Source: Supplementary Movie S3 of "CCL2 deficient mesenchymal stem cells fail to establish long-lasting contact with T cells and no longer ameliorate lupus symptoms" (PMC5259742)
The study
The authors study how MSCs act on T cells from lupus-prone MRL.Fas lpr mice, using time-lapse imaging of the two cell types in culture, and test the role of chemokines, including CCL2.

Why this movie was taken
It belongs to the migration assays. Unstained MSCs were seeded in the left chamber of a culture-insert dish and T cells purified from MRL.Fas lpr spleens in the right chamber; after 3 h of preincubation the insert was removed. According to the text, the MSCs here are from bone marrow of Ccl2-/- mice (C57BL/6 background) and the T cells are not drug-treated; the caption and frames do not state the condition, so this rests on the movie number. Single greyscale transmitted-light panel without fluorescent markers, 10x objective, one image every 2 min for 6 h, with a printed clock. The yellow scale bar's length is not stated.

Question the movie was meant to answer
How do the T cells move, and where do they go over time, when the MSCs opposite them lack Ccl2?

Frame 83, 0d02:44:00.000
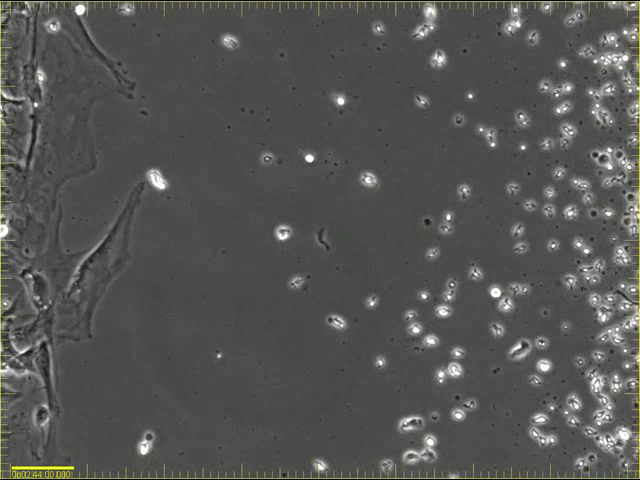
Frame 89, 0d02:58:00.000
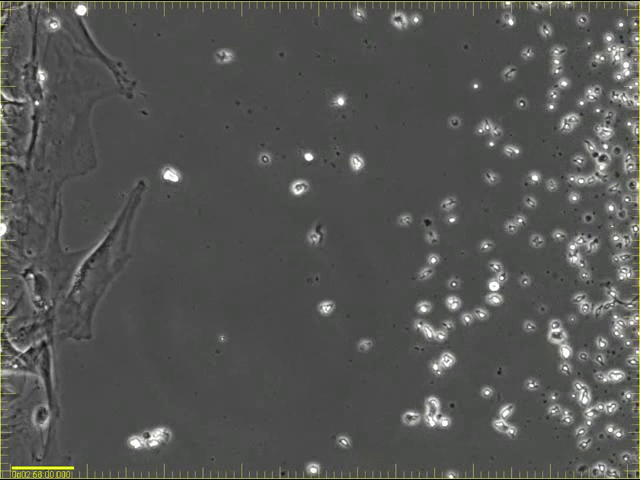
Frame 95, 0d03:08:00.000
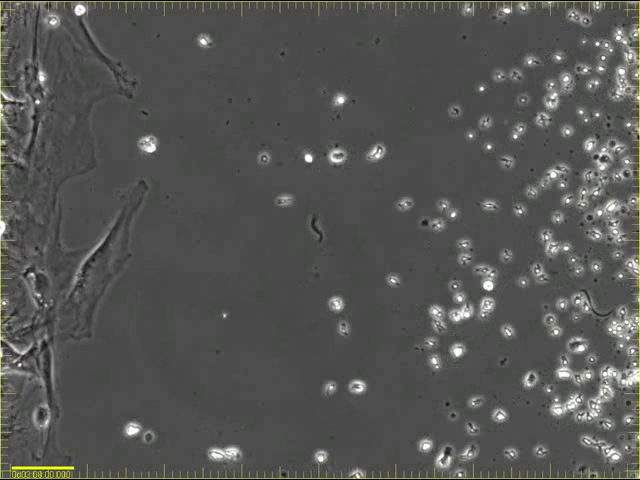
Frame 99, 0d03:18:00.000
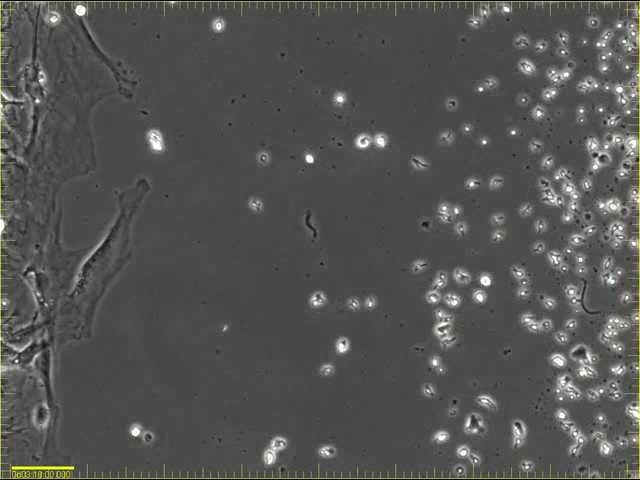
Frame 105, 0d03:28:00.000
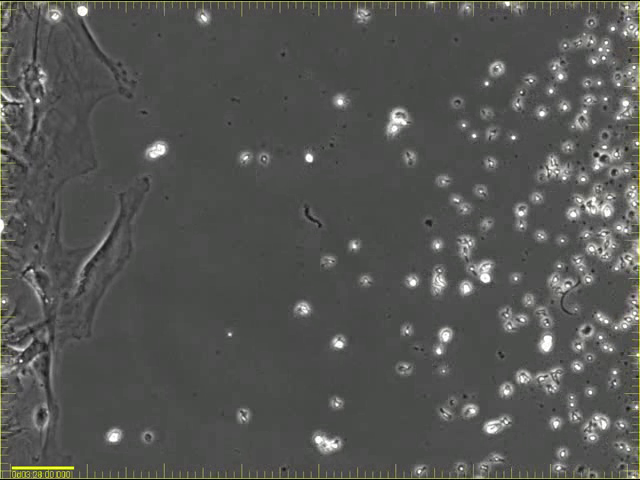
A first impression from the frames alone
T cells gather around a large shape-cycling cell that may then reach the fibre. Seen: a long, large dark-centred cell moves through the crowd (about frames 73 to 89). A dense T-cell cluster is present near its last position at frame 93 and loosens by about frame 98. A flattened dark-centred cell is seen nearby at frame 99, a large bright rounded cell at 103 to 105, and a large bright cell against the fibre at 109 to 111. Established knowledge: antigen-presenting cells gather T cells in reversible clusters, and phagocytes flatten and round. Inference: this could be one contaminating macrophage or dendritic cell that organises clustering and engages the fibre. If so, some T-cell clustering is not T cell to T cell adhesion. Identity across sampled frames is not proven.

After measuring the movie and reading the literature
Large cell joins a cluster already forming
One large dark-centred cell does crawl through the T cells to a temporary cluster, but that group was already forming before it arrived, the cell had no more neighbours than ordinary cells, and the bright cell later seen at a fibre cannot be shown to be the same one.

What the claim needs, first. Cell type and cause need live labels and depletion, which cannot be done on this movie. Identity across frames, order of arrival and neighbour excess could be tested; none supported the claim in the nominated window.

The first reader proposed that one large, shape-changing cell, perhaps a leftover macrophage or dendritic cell, gathers T cells and then engages a fibre. The cell is real. While isolated at frames 73 to 83 it is larger than 92 to 98 percent of other outlined objects in all six frames checked, and it can be followed, less surely, to 89. The file repeats almost every image, so steps are about four minutes.

The cluster is real too, but the order is wrong for gathering. Its site was already dense at frame 83, when the large cell was 77 pixels from the centre. The cell reached the edge at 93. Across 18 frames of this one cell, local coverage was 0.289 against 0.293 for ordinary cells at similar depth; the same measure detects a visible rosette at 45 to 55, 0.534 against 0.327. The one other movie that could be tested, S2, also shows no excess. A negative result from S6 is withdrawn because its detections proved to be debris.

The life history probably joins different cells. At 99 and 101 the dark flattened cell and a bright round cell are both present, 21 to 23 pixels apart. A bright doublet formed at 103 nears the fibre by 107 to 109. One member could be the original cell, rounded, but spacing there is about 14 pixels while steps are about 16, so identity is open.

Evidence against my reading deserves weight. The cluster was densest as the large cell arrived and loosened afterwards. Two, perhaps three, of six very dense episodes had a large cell in or beside them by unblinded eye, without a chance rate. In the earlier one a large cell carries small cells at 37 to 45 and a rosette follows. A second large cell leaned towards an excess, inconclusively.

Contamination is possible: depletion used B220, GR-1 and CD11c, with purity typically above 90 percent. A T blast is equally possible. Figures 4, 5, 6 and S3 and the passages read do not address the matter. Macrophage-lymphocyte clusters and T-cell aggregates are established phenomena. What remains is a weak lead, limited to one movie.

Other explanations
1. A contaminating macrophage or dendritic cell organises clusters. For: antibodies used for depletion were B220, GR-1 and CD11c, purity typically >90%, so CD11b-positive macrophages could remain; the early rosette; density peaks on arrival at 93. Against: the group precedes arrival; no excess neighbours at 67-101; no excess in S2. About 20% that some large cells do this sometimes; under 5% for the full story including the fibre.
2. Activated T blast or other large lymphocyte. For: motile, in a T-cell preparation. Against: no marker. Not separable from rival 1 as to cell type.
3. Chance meeting in a field that thickens to the right. For: the site was at the 70th-94th percentile of density at 75-91; at least 3 of 6 very dense episodes have no large cell that I identified beside them. Against: the rosettes at 45-57 and 93 look compact. A likely contributor.
4. Artefact. Repeated frames halve time resolution and haloes merge neighbours; this limits identity but does not create the cell or cluster.

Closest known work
PMC6115886 (opened), nearest: human mononuclear cells form monocyte-macrophage and lymphocyte clusters within an hour of influenza exposure, and anti-ICAM-1 prevents clustering; it cites 1974 work on macrophage-lymphocyte clusters in vitro. Same: the kind of cluster proposed. Different: virus-exposed human cells, identified cell types.
PMC6143661 (opened): activated CD8 T cells aggregate with each other through LFA-1 and ICAM-1. Same: clustering with no myeloid centre. Different: tumour and OT1 cultures.
PMC4629691 (opened): review of T-cell motility and detachment from dendritic cells. Different: lymph node, identified cells.
PMC5259742 (source, opened): same movie, clusters not analysed.
Left as new: only a possible occurrence in this lupus T-cell migration assay, unproven.

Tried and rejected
Automatic large-cell detectors: the final one finds only the darkest centres and misses the tracked cell at 73-85, so it was followed by hand; in S3 it gave only 11-12 usable detections, no excess (0.254 v 0.259, CI -0.053 to 0.040). Peak counts of neighbours undercount dense clusters; replaced by coverage. Second large cell: 0.218 v 0.190, CI -0.003 to 0.061, inconclusive and leaning towards an excess. S4: 0.267 v 0.201, CI -0.031 to 0.184, inconclusive. S6: discarded as debris. S1: up to 48 detections per frame, attributed to gaps between crowded cells. First size test failed by a coding error and was rerun. Speed in micrometres not claimed because the S3 bar length is unstated.

